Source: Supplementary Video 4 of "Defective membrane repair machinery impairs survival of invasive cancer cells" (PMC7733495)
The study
The authors culture MDA-MB-231 human breast cancer cells on glass coated with fibrillar type I collagen, film them as they migrate, and study plasma membrane integrity and the role of annexins, using calcium imaging, laser wounding and shRNA knock-down.

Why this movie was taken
It follows cells without annexin knock-down. Cells were seeded on collagen I for 24 h, then loaded for 1 h at 37 °C with Fluo-4-AM, a dye that is brighter when intracellular calcium rises; the authors use it as an indicator of plasma membrane integrity. Single panel, wide-field fluorescence, dye shown in white on black; there is no second marker. Images were taken every 30 s for 2 h, which fits the 241 frames of the file; playback is 10 frames per second. Field width 250 µm; no clock or scale bar is visible in the first and last frames.

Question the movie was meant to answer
Does the intracellular calcium signal change in cells on collagen I over the recording, and if so in which cells, when and for how long?

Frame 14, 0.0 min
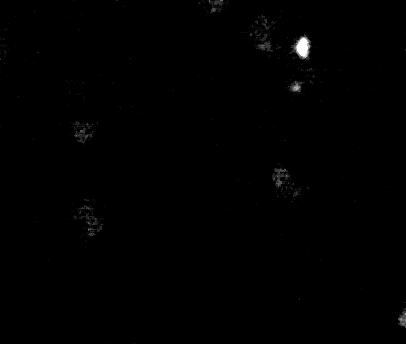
These MDA-MB-231 breast cancer cells are crawling on fibrillar collagen I, which they grip through adhesions and pull on with actomyosin. A resting cell keeps cytosolic calcium near 100 nM against millimolar calcium outside, using pumps in the plasma membrane and endoplasmic reticulum. A tear in the membrane would let calcium rush in, and in other work that influx recruits annexins to membrane phospholipids, where they help reseal the hole before pumps restore the baseline. These cells have no annexin knock-down, so the recording asks whether calcium rises occur during migration and whether they recover. Fluo-4 cannot identify the source: channel opening or release from internal stores would also brighten it.

At the start most visible cells seem to hold calcium low, since their Fluo-4 is barely above background and patchy; other cells, and thin protrusions, may be too dim to see. One compact cell, roughly 10 by 14 µm, is already saturated, and a smaller, weaker spot lies close by. That cell may have high calcium from a breach, a signalling transient or dying, but being rounded or heavily loaded with dye could look similar. A single frame cannot separate these; a fall in its signal would favour a transient, and persistence a lasting cause.

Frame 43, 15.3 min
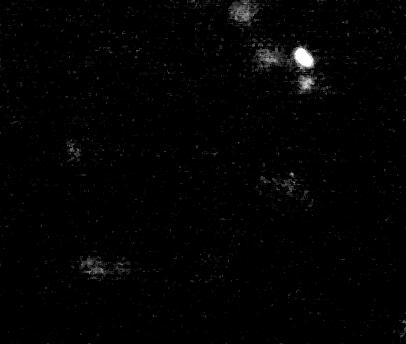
One cell, or a pair in contact, has a brief calcium rise while migrating. The lower-left cell crawls roughly 25–30 µm over the interval; its signal jumps between 7.9 and 8.5 min, first and most strongly in a lobe beside its main body that was barely evident before. It peaks about 2.5-fold higher at 9–10 min, falls by 11.1 min and is back at its earlier level by 11.6 min, so the visible rise lasts about 3 min. The lobe may be a protrusion or a dim neighbour. Recovery fits a small tear that resealed and let pumps clear the calcium, but channel opening or store release would look the same.

The compact cell stays saturated for 15 min, turning and shifting only a few micrometres, which argues against one short transient. Sustained high calcium, dying or heavy dye loading remain possible, and saturation could hide fluctuations. Its weaker neighbour stays visible and appears slightly broader. Other cells move or reshape without a clear calcium spike; the background grain also rises, so their slight brightening is not evidence of influx.

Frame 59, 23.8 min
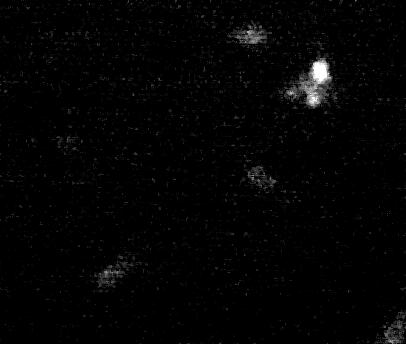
The cells keep migrating over these 8.5 min without a visible calcium spike, so the earlier lower-left rise has not recurred in the sampled frames; a spike lasting under a minute or so could be missed. The cells move in different directions, which argues for active crawling rather than stage drift.

The dim cell beside the saturated one travels roughly 25–30 µm and, from about 21 min, touches or overlaps the compact cell and its weaker neighbour. All three then form one cluster, but the arriving cell does not light up, so contact causes no obvious calcium rise in it.

The compact cell and weaker spot also shift together by about 10–13 µm. They may be crawling, or being pushed or pulled by the dim cell, perhaps as rounded bodies attached to it. The compact cell is still saturated after 24 min; its softer edge could be a focus change, so it is not evidence of recovery. Persistence further favours a lasting cause.

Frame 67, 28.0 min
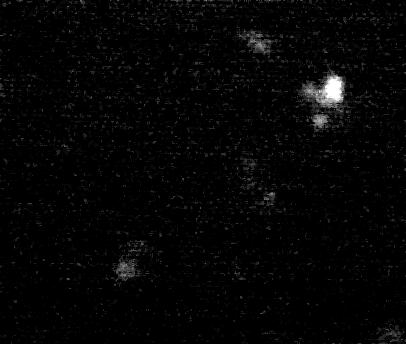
The migrating cells still show no new calcium spike: over these 4 min the lower-left cell advances about 12 µm and the upper cell about 7 µm, while their Fluo-4 stays dim.

The cluster moves as a unit. The saturated cell and the weaker spot each travel about 14 µm in nearly the same direction, and the trailing lobe of the dim cell follows. That is over 3 µm/min, quick for a compact cell with no visible protrusion, so the dim cell is probably carrying or dragging both bodies, although their own crawling is not excluded. The weaker spot's bright core fades unevenly from about 26 min, perhaps through focus or shape rather than falling calcium. The compact cell remains saturated at 28 min, with no sign of recovery.

The central cell stretches into a longer, fainter body with a small bright end. Its dye is probably spread through a thinner cell, so the dimming need not mean lower calcium.

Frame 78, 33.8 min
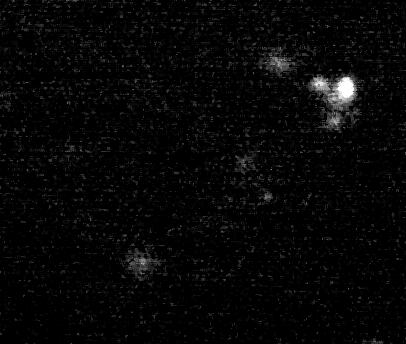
The dim cell in the cluster rounds up at one side: its lobe beside the saturated cell gathers from about 30 min into a small compact body whose Fluo-4 core climbs by roughly half by 33.8 min. Rounding thickens the dye path, but a rising calcium signal is also possible. This body is not the original weaker spot. That spot lies on the other side of the dim cell, about 25 µm away, where it dims and broadens while a faint body links it to the saturated cell, as if it were spreading or joining the dim cell. From here I call the new compact body the weaker spot. The cluster advances about 8 µm until about 31 min, then nearly stalls, and the compact cell stays saturated with no recovery.

The other migrating cells again keep calcium low: no new spike appears in these 5.8 min, although the upper cell crawls about 18 µm, fast for this line. It heads sideways, then bends toward the cluster, narrowing the gap to the dim cell's brightening lobe from about 43 to 28 µm. The lower-left cell moves about 10 µm and draws its two lobes into one rounder body without brightening, as if it retracted its rear. That strengthens the view that its lobe belongs to one cell.

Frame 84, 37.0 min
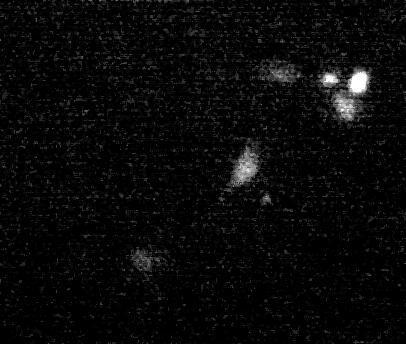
The central migrating cell undergoes an abrupt calcium rise: its Fluo-4 is barely visible at 36.5 min and bright across a tapered body about 30 µm long at 37.0 min. The other migrating cells stay dim, so this is not a general brightening of the field. A membrane tear could flood the cytosol this fast, but so could channel opening or store release. At 30 s intervals no entry site is resolved, and recovery cannot yet be judged.

The small spot beside this cell stays put and does not brighten with it, so my earlier reading of it as the cell's bright end now looks doubtful; it may be a separate fragment or another cell.

The cluster advances another 5–8 µm. The original spot beneath the saturated cell and the haze above it merge into one rounder, dim body, the main part of the dim cell; its brightening partly reflects compaction, though a calcium rise is possible. The newer weaker spot keeps brightening and begins to saturate at its core, so its signal has now climbed for several minutes. The compact cell remains saturated. The upper cell advances about 6 µm but no longer closes on the cluster.

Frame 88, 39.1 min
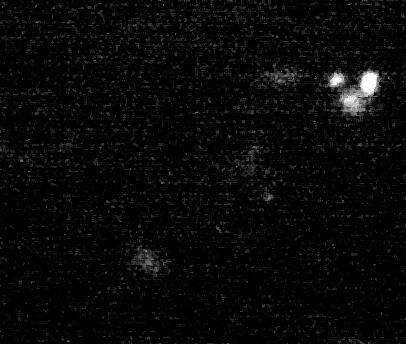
The central cell clears its calcium rise almost as fast as it appeared: its whole body is bright at 37.0 min and almost invisible at 37.5 min, so the visible rise lasts under about a minute. A faint body is still there at 39.1 min, so the cell has not simply detached. Rapid recovery means the influx or release stopped and pumps removed the calcium. In wounding studies small tears can reseal within tens of seconds, so repair is possible, but so brief a pulse fits channel opening or store release at least as well. Dye leakage cannot be judged, because the cell was barely visible beforehand too. No second pulse appears by 39.1 min.

The small nearby spot stays unchanged through the pulse and recovery, strengthening the view that it is separate.

The saturated cell moves another 6 µm without recovering, while the dim cell follows about 5 µm, drawing tight against it. The dim cell's centre is modestly brighter, probably from rounding, though a small calcium rise remains possible. The upper and lower-left cells barely advance and show no spike.

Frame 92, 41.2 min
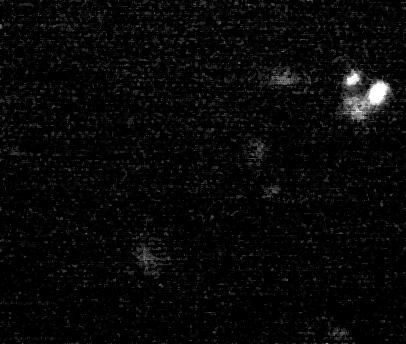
The central cell gathers its faint, elongated body into a rounder one after its calcium pulse, without a second pulse. Between 39.1 and 39.6 min its visible centre moves roughly 10 µm, and the small spot behind it shifts about 5 µm the same way; a hint of a strand joins them at 40.2 min. My reading of that spot as separate therefore weakens: it may be a trailing tail or a tethered fragment. Actomyosin retraction would explain this. Calcium can activate myosin through calmodulin, but linking this movement to the earlier pulse is a guess.

The cluster also moves together, most clearly between 40.2 and 40.7 min. The saturated cell and weaker spot travel about 8–10 µm overall, consistent with mechanical coupling to the dim cell. That cell's bright core softens as its body broadens, favouring shape change, though a small calcium fall is possible. The compact cell stays saturated. The upper and lower-left cells remain dim, and another dim cell appears at the lower edge, probably crawling in.

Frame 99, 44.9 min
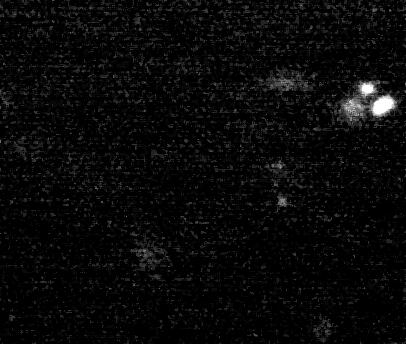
No new calcium spike appears, and the central cell's pulse has not recurred. The weaker spot, however, completes its slow climb: its core is fully saturated from about 42 min, so a body that began dim at 28 min now holds a sustained bright signal. That fits lasting high calcium, with rounding adding to it.

The central cell moves about 17 µm toward the small spot, mostly in one step between 42.8 and 43.9 min, when the spot also jumps about 6 µm the same way. Other cells hold still, so this is not stage drift. The paired movement strengthens the case for a physical link, but because the spot now lies ahead, my trailing-tail reading looks doubtful. It could be part of the cell's leading end or a tethered fragment. The cell's final fading is probably spreading or focus.

In the cluster, the saturated cell and weaker spot shift about 9–12 µm while the dim cell's body barely moves, and a dark gap opens beside the saturated cell, which turns. This weakens simple towing by the dim cell's body; a thin, undetected protrusion might still pull them, or they may move themselves. The compact cell remains saturated. The upper cell spreads sideways, and the lower-edge cell crawls about 10 µm, both without a spike.

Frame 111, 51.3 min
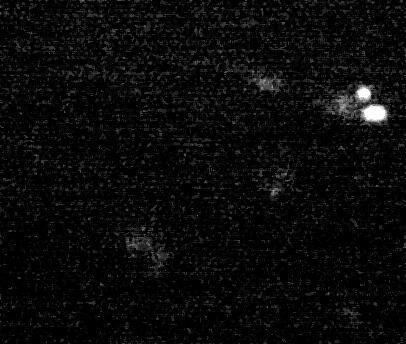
The migrating cells again show no calcium spike, while the central cell appears to draw its two ends together. Its faint body and the small spot close from about 21 to 13 µm, and a continuous body joins them at 50.2 min. That favours the spot being part of this cell, probably one end, over a separate fragment.

The lower-left cell broadens at about 47 min into two dim lobes roughly 15 µm apart. It may be respreading, but this reopens the possibility of two cells in contact, so my one-cell reading is less secure.

The saturated cell swings about 6–8 µm toward the dim cell and back by 47.0 min, turning, while the weaker spot barely moves. This suggests a rounded, loosely attached body more than steady crawling. It remains saturated. The weaker spot's bright core enlarges slightly, perhaps through focus, shape or rising calcium.

The upper cell crawls about 11 µm away from the cluster and the lower-edge cell about 19 µm inward, so movement continues at low calcium.

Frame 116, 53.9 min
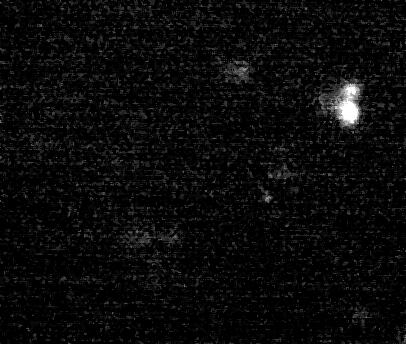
The dim cell and its two bright neighbours pack closer together, while no migrating cell shows a calcium spike. The saturated cell pivots and shifts about 6 µm toward the dim cell by 51.8 min, pauses, then jumps roughly 10 µm the same way after 53.4 min. The weaker spot follows by about 5 µm in that last step. Pulling by the dim cell through a protrusion or contact could produce such stop-and-go motion, although a loosely attached body could also roll. The weaker spot's core dims as both bodies blur, so focus or height explains this at least as well as falling calcium. The larger cell stays saturated.

The upper cell crawls nearly 20 µm farther from the cluster, again at low calcium. The lower-left cell joins its lobes into one body near 52 min, then shows two again, one in a new position. That favours one cell respreading, though a pair is not excluded. The central cell's ends also join briefly and separate to about 17 µm, so its earlier drawing-together was not lasting.

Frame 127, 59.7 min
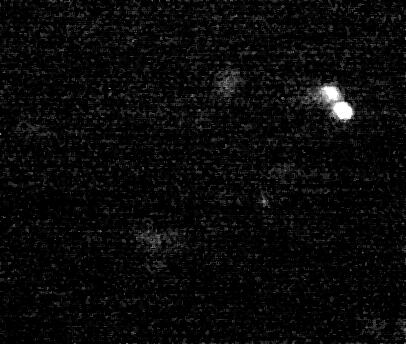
The weaker bright body is being drawn toward the dim cell while staying attached to the saturated one. It travels about 13 µm, fairly steadily, whereas the saturated cell shifts only about 4 µm. Their centres stay roughly 13 µm apart as the pair swings by about 40°, so they behave as two bodies stuck together. The dim cell stretches away from them by 58.7 min, then looks compact beside the weaker body at 59.7 min, which fits protrusion followed by contractile pulling. Movement by the weaker body itself is not excluded.

The weaker body's core dims further until about 55 min, then regains the saturation it held before 53 min, almost fully by 59.7 min. Calcium may have dipped and risen again, but the saturated cell's outline sharpens too, so refocusing or rounding could explain part of this. The larger cell shows no recovery after an hour.

No migrating cell shows a spike. The upper cell keeps drifting away sideways for about 3 min, then turns, ending roughly 10–11 µm from where it began rather than returning to its earlier position. The lower-edge cell retreats about 10 µm. The lower-left cell joins its lobes again, further favouring a single cell.

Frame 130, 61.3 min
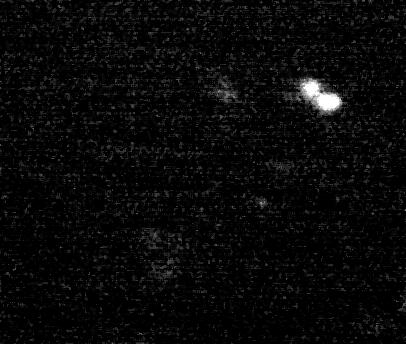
The cluster is moving actively again. The two bright bodies are carried toward the dim cell's side, the saturated cell at up to about 12 µm/min, while the small central spot barely moves. The weaker body travels about 13 µm and the saturated cell about 10 µm. Both move fastest at first, then the saturated cell slows and the pair swings about 20° further, still about 14 µm apart. A faint part of the dim cell lies ahead of them, which fits its protruding and then pulling attached cargo, although no traction is visible.

The weaker body's core stays saturated, and the saturated area now spreads beyond its extent at 42–53 min as its edges soften. Loss of focus alone should dim the core, so a refocusing explanation weakens. A calcium rise is more likely, though rounding or light from its saturated neighbour could contribute. The larger cell shows no recovery.

The migrating cells show no spike. The upper cell shifts about 5 µm as it reshapes, while the lower-left cell stretches into a three-pronged form, then two dim patches about 20 µm apart, probably respreading.

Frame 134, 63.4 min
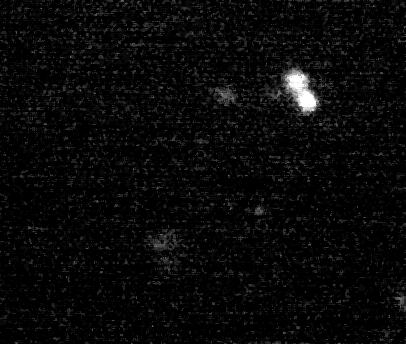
The two bright bodies keep moving as a coupled pair, with no sign of calcium recovery in the larger cell after 63 min. The saturated cell travels about 13 µm and the weaker body about 10 µm, faster in the second minute. Their centres stay about 14 µm apart while the pair rocks, swinging, partly reversing, then swinging again, about 20° in all. A faint patch, probably the dim cell, still lies ahead and shifts the same way, which suits a flexible tether pulled by that cell, though it is too faint to follow throughout.

The weaker body's core becomes broader, softer and more mottled, so it no longer supports the further calcium rise I favoured at 61.3 min; defocus or flattening is as likely as a calcium fall.

No migrating cell spikes. The lower-left cell draws its two patches from about 20 to 13 µm apart, consistent with one cell contracting. The small central spot moves about 5 µm away from the central cell's last visible body, which fades from view, probably by spreading or leaving focus.

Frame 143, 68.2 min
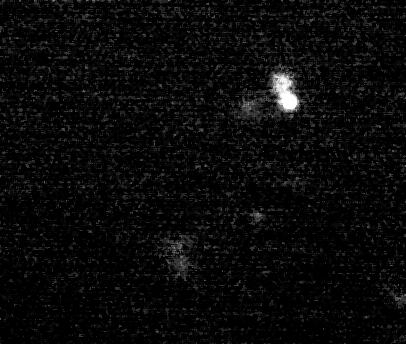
The upper cell migrates toward the bright pair without a calcium spike. It crawls about 17 µm, mostly between 64 and 66.6 min, then nearly stops. The pair first rocks in place, swinging about 15° one way and over 30° back, then shifts 4–8 µm toward the upper cell after 67.1 min. The gap between the upper cell and the saturated one roughly halves, from 50 to 24 µm. A faint haze lies between them, so the upper cell or the dim cell may be pulling the pair through thin processes. The two faint bodies could even be parts of one stretched cell, so my separate labels are less secure.

The weaker body's core becomes dimmer and mottled while its saturated neighbour keeps a sharp outline. That makes general defocus a poorer explanation and falling calcium, dye loss or local flattening more plausible. The larger cell still shows no recovery.

The lower-left cell gathers its lobes by 65 min, then elongates and advances about 8 µm, further evidence that it is one cell.

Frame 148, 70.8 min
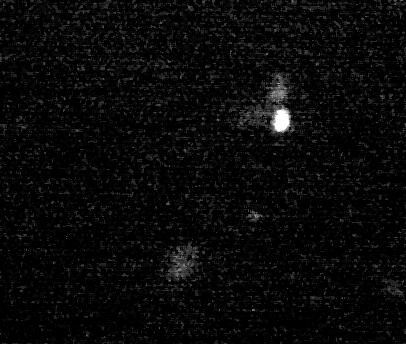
The weaker bright body loses more than half of its Fluo-4 signal and loosens from its saturated neighbour. After 69.3 min it fades steadily, from largely saturated to about one and a half times as bright as the lower-left migrating cell by 70.8 min. The neighbour stays sharp and saturated, so general defocus or bleaching is unlikely. The body may be clearing calcium, but dye loss through a failing membrane would look the same, and local flattening or a height change could contribute. A drop over about 90 s also strengthens the fall suspected at 68.2 min, and ends a bright state that had lasted, with a dip near 55 min, since about 42 min.

The saturated cell moves about 11 µm, nearly all between 69.3 and 70.3 min, then stalls. The weaker body barely moves at first, so their centres separate from roughly 12 to 18 µm. This weakens my view of a fixed pair; any remaining link must stretch. The upper cell's faint body meanwhile extends to the saturated cell, so it may be pulling, and it does not spike.

The lower-left cell draws its lobes into one rounder body, again without a calcium spike.

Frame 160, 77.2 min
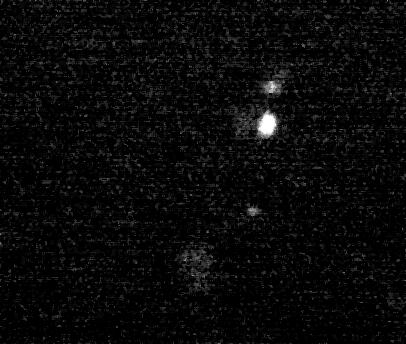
The upper cell appears to pull on the saturated cell again. Through 75.1 min the saturated cell only rocks by about 3–4 µm, then it moves roughly 9 µm toward the upper cell's faint body, which shifts about 6 µm the same way. This stop-and-go motion, with puller and cargo moving together, fits intermittent actomyosin traction on a loosely attached body, though no process or force is visible.

The weaker body travels only about 4–6 µm and is left some 23 µm from the saturated cell, further weakening the fixed-pair reading. It gathers into a compact core and becomes modestly brighter from about 74 min. Some dye therefore remains, so complete leakage cannot explain its earlier loss; rounding or a small calcium rise could explain the partial regain.

The saturated cell shows no recovery. The lower-left cell stretches, forms two lobes and advances about 9 µm. At 75.1 min alone its larger lobe brightens about 1.4-fold, and by 75.6 min it has dropped below its earlier level. This is much weaker than its rise near 9–10 min, and contraction of the lobe followed by spreading explains it as well as a small, brief calcium rise. No other migrating cell shows a spike.

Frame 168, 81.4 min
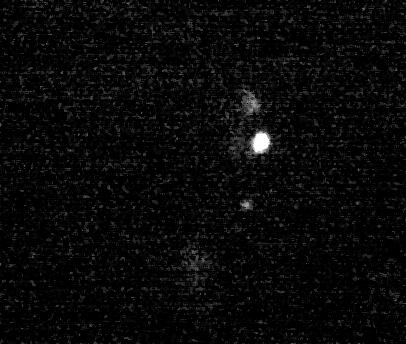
The weaker bright body is following the saturated cell again rather than being left behind. It travels about 16 µm and the saturated cell about 12 µm in a broadly similar direction, while their centres stay roughly 21–25 µm apart and the pair swings by about 20°. This revives some form of link, perhaps through the faint body beside the saturated cell, which moves along with them. The saturated cell recoils about 4 µm near 79.8 min, then moves about 7 µm in the next minute, as intermittent pulling on loosely held cargo might produce.

The weaker body also stretches a faint extension away from its brighter end, and its core softens. It could be crawling itself, and spreading explains the softer signal as well as falling calcium does.

The small central spot creeps about 5 µm toward the cluster and now shines about twice as brightly as it did near 30 min, after a gradual climb since about 60 min. A slow calcium rise in a cell end or fragment would do this, though rounding or lifting into focus could too. The lower-left cell barely advances and fades, probably by flattening or leaving focus. No migrating cell shows a calcium spike, and the saturated cell shows no recovery after 81 min.

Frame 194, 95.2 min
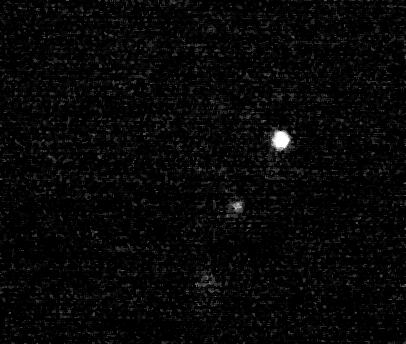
The weaker bright body loses nearly all its remaining detectable Fluo-4. It stretches by 83.5 min, shows two faint patches about 10 µm apart at 86–88 min, then sinks to near the background by 95.2 min. Spreading into a thinner cell or fragmentation could begin this fading, with dye loss or falling calcium adding to it. The small central spot not only keeps its signal but holds the higher level reached near 81 min, arguing against bleaching or defocus alone; the fading does not prove membrane repair or death.

The saturated cell creeps about 12 µm until 90.4 min, then only jitters by 3–4 µm. It also loses its elongated outline and becomes nearly round from about 88 min, as a cell drawing in its last attachments would. The weaker body barely follows, so the link I revived at 81.4 min looks less secure. The haze beside the saturated cell shifts around its edge, so a thin cell may still carry it. Saturation persists after 95 min, with no visible recovery.

The lower-left cell elongates at about 86 min, gathers into a compact body by 90.4 min, then advances roughly 10 µm by 93 min. That sequence suits rear retraction during crawling, and no migrating cell shows a calcium spike.

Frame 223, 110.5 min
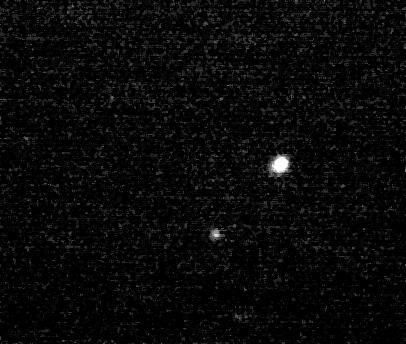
The small central spot is pulled or recoils abruptly, while the saturated cell is carried along slowly. The spot drifts about 13 µm to one side by 107.8 min, then between 109.4 and 110.5 min travels nearly 20 µm in a new direction; the saturated cell shifts only 3–4 µm over the last minutes, so the stage did not jump. A loosely held cell end or fragment could move this way when a stretched, unseen process contracts or lets go of the collagen, although no strand is visible. The spot stays compact and shows no calcium rise with the jump, but its slow climb has brought it to more than twice its brightness of about 30–60 min, so its calcium may be drifting upward.

The saturated cell covers about 15 µm at roughly 1 µm/min, so its jittering at 95 min was only a pause. It stays saturated and nearly round after 110 min, with no visible recovery, and the weaker body does not regain a bright core.

The lower-left cell crawls about 30 µm, becoming barely detectable, which fits a thin, migrating cell at low calcium. No spike appears, but pulses under 30 s, or in cells this faint, could be missed.

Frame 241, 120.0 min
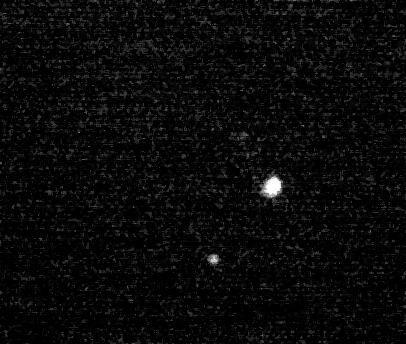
The small central spot keeps moving with decaying speed: it covers about 9 µm by 112.1 min, only 7–8 µm more by 116.8 min, then nearly stops. Fast-then-slow motion fits a stretched process relaxing or contracting after release, and the spot keeps its raised signal without a further jump.

The saturated cell barely moves until 113.7 min, travels about 13 µm by 118.4 min, then stalls. A faint body, visible from about 113 min, stays behind it as the gap widens from about 28 to 36 µm. This body is therefore not visibly towing it; my thin-carrier reading remains a guess. The lower-left cell is lost near the lower edge, probably leaving or flattening.

The recording ends with no third clear spike, leaving two brief, recovered rises, in the lower-left cell (about 3 min) and the central cell (under about 1 min). Slower changes lie apart from these: the weaker body's rise from about 28 min and fall near 70 min, and the small spot's gradual climb. The larger compact cell remains saturated for two hours. Fluo-4 is small enough to escape a wide-open tear, so its retention favours a largely sealed membrane, with sustained calcium or heavy loading, though saturation could hide slow leakage.

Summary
MDA-MB-231 cells crawl on collagen I by gripping fibrils and contracting actomyosin, while pumps keep cytosolic calcium low. A membrane tear, an opened channel or release from stores would raise calcium and brighten Fluo-4. Most migrating cells stayed dim while they moved, stretched and retracted. Two showed brief rises that reversed: the lower-left cell, from 8.5 min and back to its earlier level by 11.6 min, and the central cell at 37.0 min, dim again by 37.5 min. The central cell remained faintly visible and later gathered its body, so it did not simply detach. One compact cell stayed saturated for all 120 min, yet travelled with stop-and-go motion, often beside dim cells that may have pulled it, and became nearly round from about 88 min. The weaker spot first seen near it dimmed after about 26 min and merged with a dim cell by about 37 min. A different compact body then took its place: it rounded up from that dim cell's side, brightened from about 28 min, was saturated at about 42–53 min and again around 60 min, lost more than half its signal between 69.3 and 70.8 min, partly regained it, and was near background by 95.2 min. By the end, most dim cells could no longer be detected.

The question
The movie answers this partly. Calcium signal changes in a minority of cells. The brief changes are the lower-left cell for about 3 min and the central cell for under about 1 min, bright at 37.0 min but not at 36.5 or 37.5 min; a one-frame, roughly 1.4-fold brightening of the lower-left cell at 75.1 min may be only contraction. The slow changes are the weaker body, bright for about half an hour with a dip near 55 min, and the small central spot, which more than doubled between about 60 and 100 min; both may mix calcium with shape, focus or dye loss. The compact cell is saturated throughout, so it has no visible transient, though fluctuations could be hidden. The movie cannot show that the brief rises are tears that resealed. Pulses under 30 s, or in cells too dim to see, could be missed.

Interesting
The central cell's pulse cleared within about a minute, and the lower-left cell's in about three. In laser-wounded MDA-MB-231 cells, dye entry through the wound levels off at about 60 s (PMC10719157), so both are slow enough for repair, but a channel or store pulse is at least as likely. I am confident of the rises, not their cause. Imaging every second with an impermeant dye in the medium, then blocking channels or emptying stores, would separate these.

The saturated cell moved about 10 µm in short steps, sometimes alongside a dim cell. It may be a rounded cell carried by thin, migrating neighbours. Confidence is moderate for passive motion and low for the carrier, because a faint body was left behind after about 113 min. A membrane label with phase contrast, plus a myosin inhibitor, would test it.

The weaker body rounded up from a dim cell, brightened over about 14 min, then dimmed within 90 s at about 70 min while its neighbour stayed saturated. It may be a cell part that lost calcium control and later cleared calcium or lost dye through a failing membrane; partial regain argues against complete leakage. Confidence in the cause is low. A ratiometric calcium dye with a viability dye would distinguish them.

